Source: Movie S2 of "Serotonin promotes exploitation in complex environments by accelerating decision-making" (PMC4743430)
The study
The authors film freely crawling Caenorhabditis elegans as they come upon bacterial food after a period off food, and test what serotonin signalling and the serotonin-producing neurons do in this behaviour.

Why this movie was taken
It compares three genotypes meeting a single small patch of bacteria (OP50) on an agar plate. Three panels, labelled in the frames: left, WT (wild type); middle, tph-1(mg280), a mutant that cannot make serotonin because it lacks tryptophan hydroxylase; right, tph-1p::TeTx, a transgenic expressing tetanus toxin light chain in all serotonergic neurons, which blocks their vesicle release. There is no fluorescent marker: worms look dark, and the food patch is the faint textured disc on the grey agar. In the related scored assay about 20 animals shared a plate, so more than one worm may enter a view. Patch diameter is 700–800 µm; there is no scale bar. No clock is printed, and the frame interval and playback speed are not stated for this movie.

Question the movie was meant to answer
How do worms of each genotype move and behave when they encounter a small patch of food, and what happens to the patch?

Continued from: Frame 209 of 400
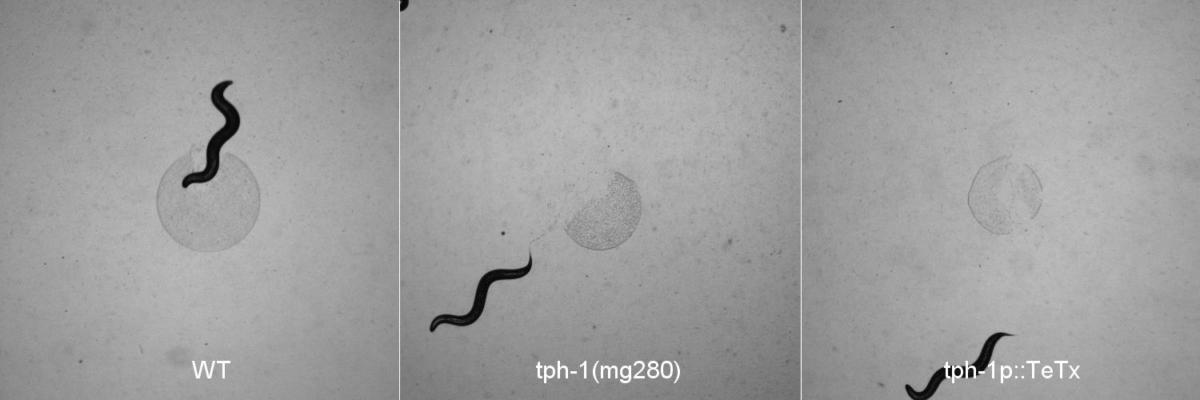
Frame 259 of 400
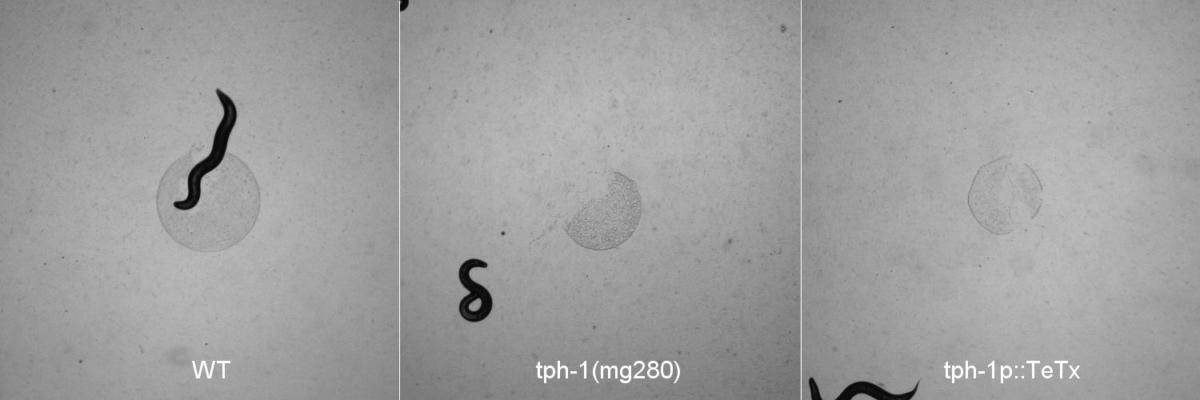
The tph-1 worm interrupts its run off food with a reversal and a deep turn. Its tail advances, then stalls; the whole body slides backward, and the head curls round to meet the trunk in an omega-like loop. Backward drive probably comes from AVA and A-type motor neurons, and such turns are known to use RIV and SMD neurons, so this circuitry works without serotonin. Worms that lose food are known to turn more often, a local search that depends partly on dopamine [PMC4148232], but two other tph-1 worms coiled earlier in this view without touching the patch, so this turn could equally be spontaneous. Return to the patch isn't yet shown.

The wild-type worm still creeps rather than travels. Its nose hooks and sweeps about a fifth of a patch diameter into fresh bacteria, while the tail advances only slightly and the rear straightens. Cleared lawn slowly widens where the front of the body has swept, which suits grazing but also fits bacteria being pushed aside.

The TeTx worm keeps moving forward, partly beyond view, so any turn ahead may be missed. The two lawns without a worm don't change.

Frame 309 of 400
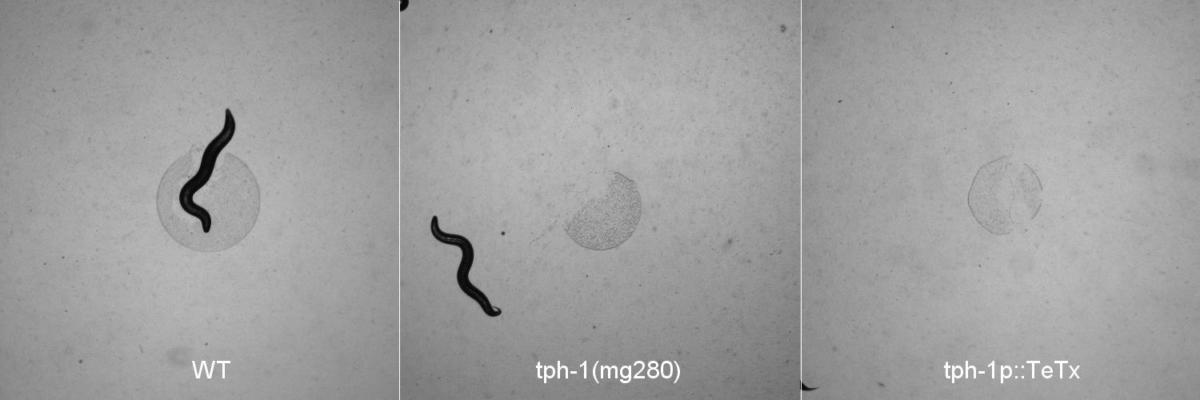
The tph-1 worm completes its omega turn and resumes forward crawling, so it can switch from backward drive through a deep turn to a new run without serotonin. Its head slides across the trunk and out past the tail, which is drawn back through the tightening loop; the tail is only just uncurling at the end. This handover probably returns drive to AVB and the B-type motor neurons. The new heading roughly undoes the outbound one but passes beside the patch rather than aiming at it, so this is reorientation, not yet recovery of food.

The TeTx worm runs out of view, its tail travelling most of a body length with no return, so its later search can't be followed.

The wild-type worm still grazes: its nose hooks round and pushes about a third of a patch diameter deeper into fresh bacteria, while its tail follows by only about a sixth of a body length. Its body moves at under a fifth of its approach speed, so the brake remains strong but incomplete, moving the mouth between sites without releasing the animal. Its lawn now loses bacteria faster, a pale crescent opening beside the bend where the head has just swept, while the other two lawns stay unchanged.

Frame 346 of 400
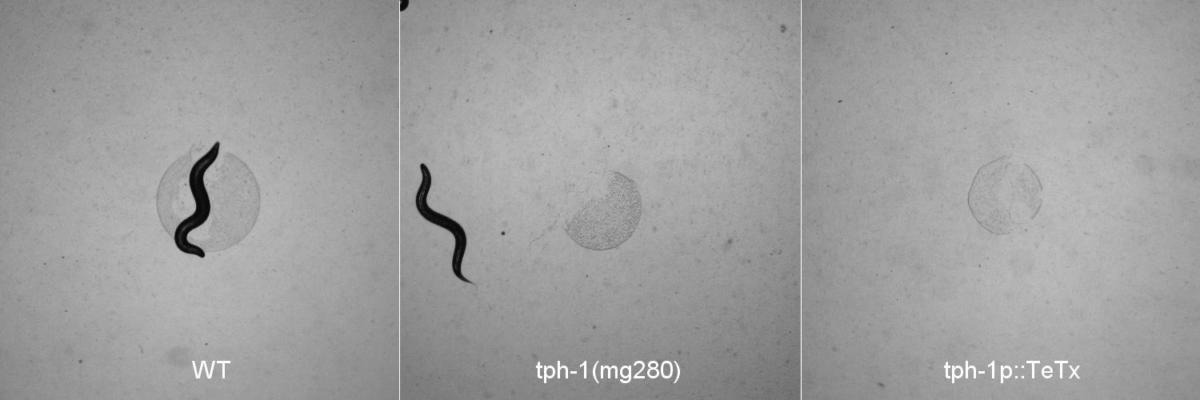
The wild-type worm shifts from grazing in place to a slow, continuous crawl across its food, so its brake is weakening while most of its body is still on bacteria. It moves at about twice its grazing speed, though still under half of its approach speed. Its tail draws in to the near rim, advancing more than a quarter of a body length, while the nose reaches the far rim and sweeps sideways along it, perhaps only an ordinary head swing. Food has not run out: large areas on both sides are untouched, while the pale zone widens along the path of the front half.

The tph-1 worm keeps bending rhythmically and uncurls its tail. Its midbody gains somewhat less ground per frame than on its outbound run, and its tail only about as much as the wild type's while it unwinds. With no bacteria beneath it, this is not a response to current feeding. It could be the recovery from its turn, or a serotonin-independent change in forward drive. Its run passes the patch without closing in. The TeTx worm has left view, and the other two lawns are unchanged.

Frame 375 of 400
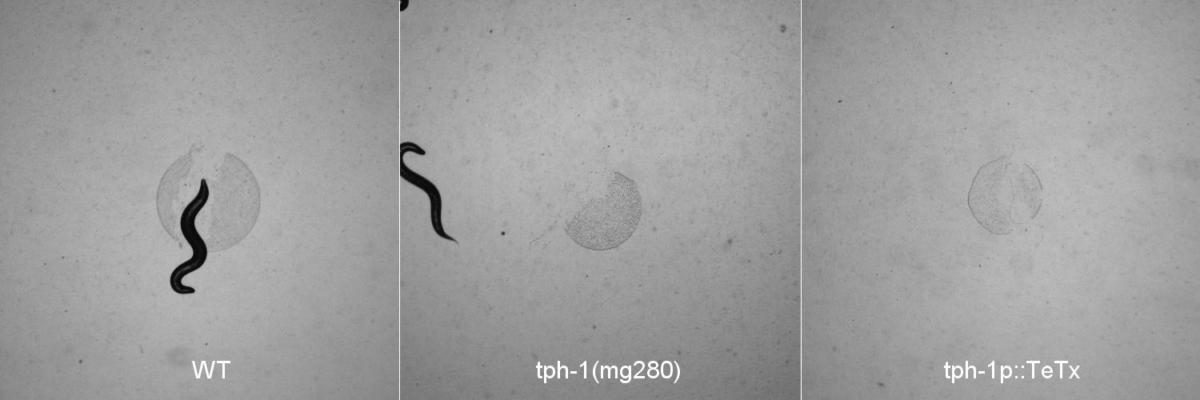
The wild-type worm now carries its front end off food, so its brake isn't retaining it at the edge. The head leads forward over bare agar, swinging from side to side with no reversal, while the tail slides from the near rim about a third of the way across the lawn, roughly a third of a body length. Forward drive is back to about 60% of its approach speed, still weaker than in the mutants' departures, perhaps because serotonin's effect is fading or because slow crawling simply carried it across this small patch. The final deep hook could be another swing or the start of a turn back.

The retreating tail exposes a pale channel, two or more body widths across in places. Bacteria are missing only where the body has been, which fits the head grazing sideways or the body dragging bacteria away. Much food remains, so depletion of the whole patch didn't force departure.

The tph-1 worm advances about a third of a body length at an unchanged pace and hooks its head at the view edge. The TeTx worm hasn't returned.

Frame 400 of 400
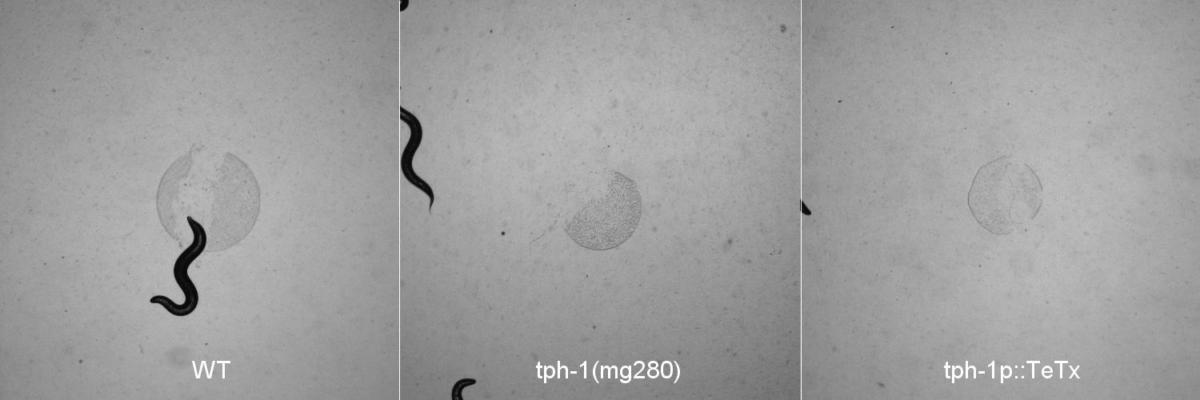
The wild-type worm continues its exit as one forward run, so the hook that ended the last interval was a head swing. It unbends within a few frames, the head makes a counter-swing over bare agar, and the tail slides about a third of a body length to two thirds of the way across the lawn, with no reversal; the rear quarter is still on bacteria when the movie ends. The brake has evidently weakened: the body gains almost as much ground per frame as the tph-1 worm's, though both look slower than the mutants' outbound runs. Fading serotonin inhibition is a probable cause, but movement alone can't show it.

The pale channel now spans much of the wild-type lawn, between two large uneaten sides. It matches the ground the body covered, as the mutants' tracks do, so the share owed to feeding can't be read from it.

The tph-1 hook also resolves into ordinary forward waves. Another tph-1 worm enters off food, the tip of one more shows briefly at a different edge, and a worm tip appears in the TeTx view, its identity unknown. Single encounters support a prompt food-triggered brake that involves serotonergic signalling, but don't separate serotonin from co-transmitters.

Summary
A fasted worm crawls by passing bends from head to tail. On meeting bacteria it should brake, so its pharynx can feed. Earlier work links much of this brake to serotonin, partly from NSM neurons that sense swallowed bacteria.

The wild-type worm's nose entered the patch near frame 53 and its body fell to about 15% of approach speed by frame 61. A whole-body reversal (frames 84–91) exposed a pale gap. It settled again and crept at under a quarter of approach speed, its head sweeping into fresh bacteria until about frame 309. It then sped up, had its front end off food by frame 375 and still had its rear quarter on the patch at frame 400.

The TeTx worm reached the rim by frame 68, crossed without a visible pause and was clear by about frame 149. The tph-1 worm grazed the rim at frames 80–87, entered by frame 98, had its head off food by frame 128 and was clear by about frame 174. It later reversed and made an omega-like turn (frames 209–309).

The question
Before contact the three leading worms crawled at similar speeds per frame, tph-1 about a tenth slower (frames 41–55), so their later speeds can be compared. Wild type slowed within about eight frames of entry and stayed in contact for about 345 frames or more. The tph-1 and TeTx worms kept their speed and left after roughly 80–90 frames. Each lawn lost about a third of its area, almost all of it where a body had passed: a channel in wild type, a broad side piece in tph-1, a track in TeTx. No patch was emptied.

The movie answers this partly. The contrast in movement is clear, but it rests on one encounter per genotype, and the wild-type patch was larger (0.8 against 0.6 of a worm's length). A prompt brake was missing in both manipulations; a slower one could not show on so small a patch. In the study's large-lawn movie, tph-1 worms travel farther in but then settle and stay. Pumping is unresolved, so eating can't be separated from dragging. Loss of serotonin synthesis and blocked release look alike here, so a co-transmitter role is untested.

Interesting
1. Worms that never slowed cleared about as large a share of their lawns as the one that stayed, and a trail followed the tph-1 worm (frames 140, 209, 259, 400). The body may carry bacteria away, so lawn loss would overstate feeding. Loss is certain; dragging is probable. Test: fluorescent bacteria, comparing gut and cuticle signal, with pumping-defective *eat-2* worms.

2. Wild type braked, grazed, then left with food remaining (frames 61–309, 346–400). Trunk speed fell to about 15% and head movement to about a third before partly recovering, so the head is slowed less but not spared; NSM serotonin is known to reduce both [PMC9882198]. The brake may fade before local food runs out. In the study's NSM movie the signal peaked about 10–15 s after edge contact and was near baseline by about 35–40 s, with the worm still on food. Fading here stays uncertain, since slow creeping could simply cross a small patch. Test: NSM calcium imaging during tracking, on patches of several sizes.

3. The tph-1 worm reversed and turned deeply after leaving food (frames 209–309). Search after food loss may not need serotonin. The turn is clear; its link to food is weak, because two other tph-1 worms coiled without touching this patch (frames 78–106). Test: count turns after leaving food or blank agar in many animals of each genotype.

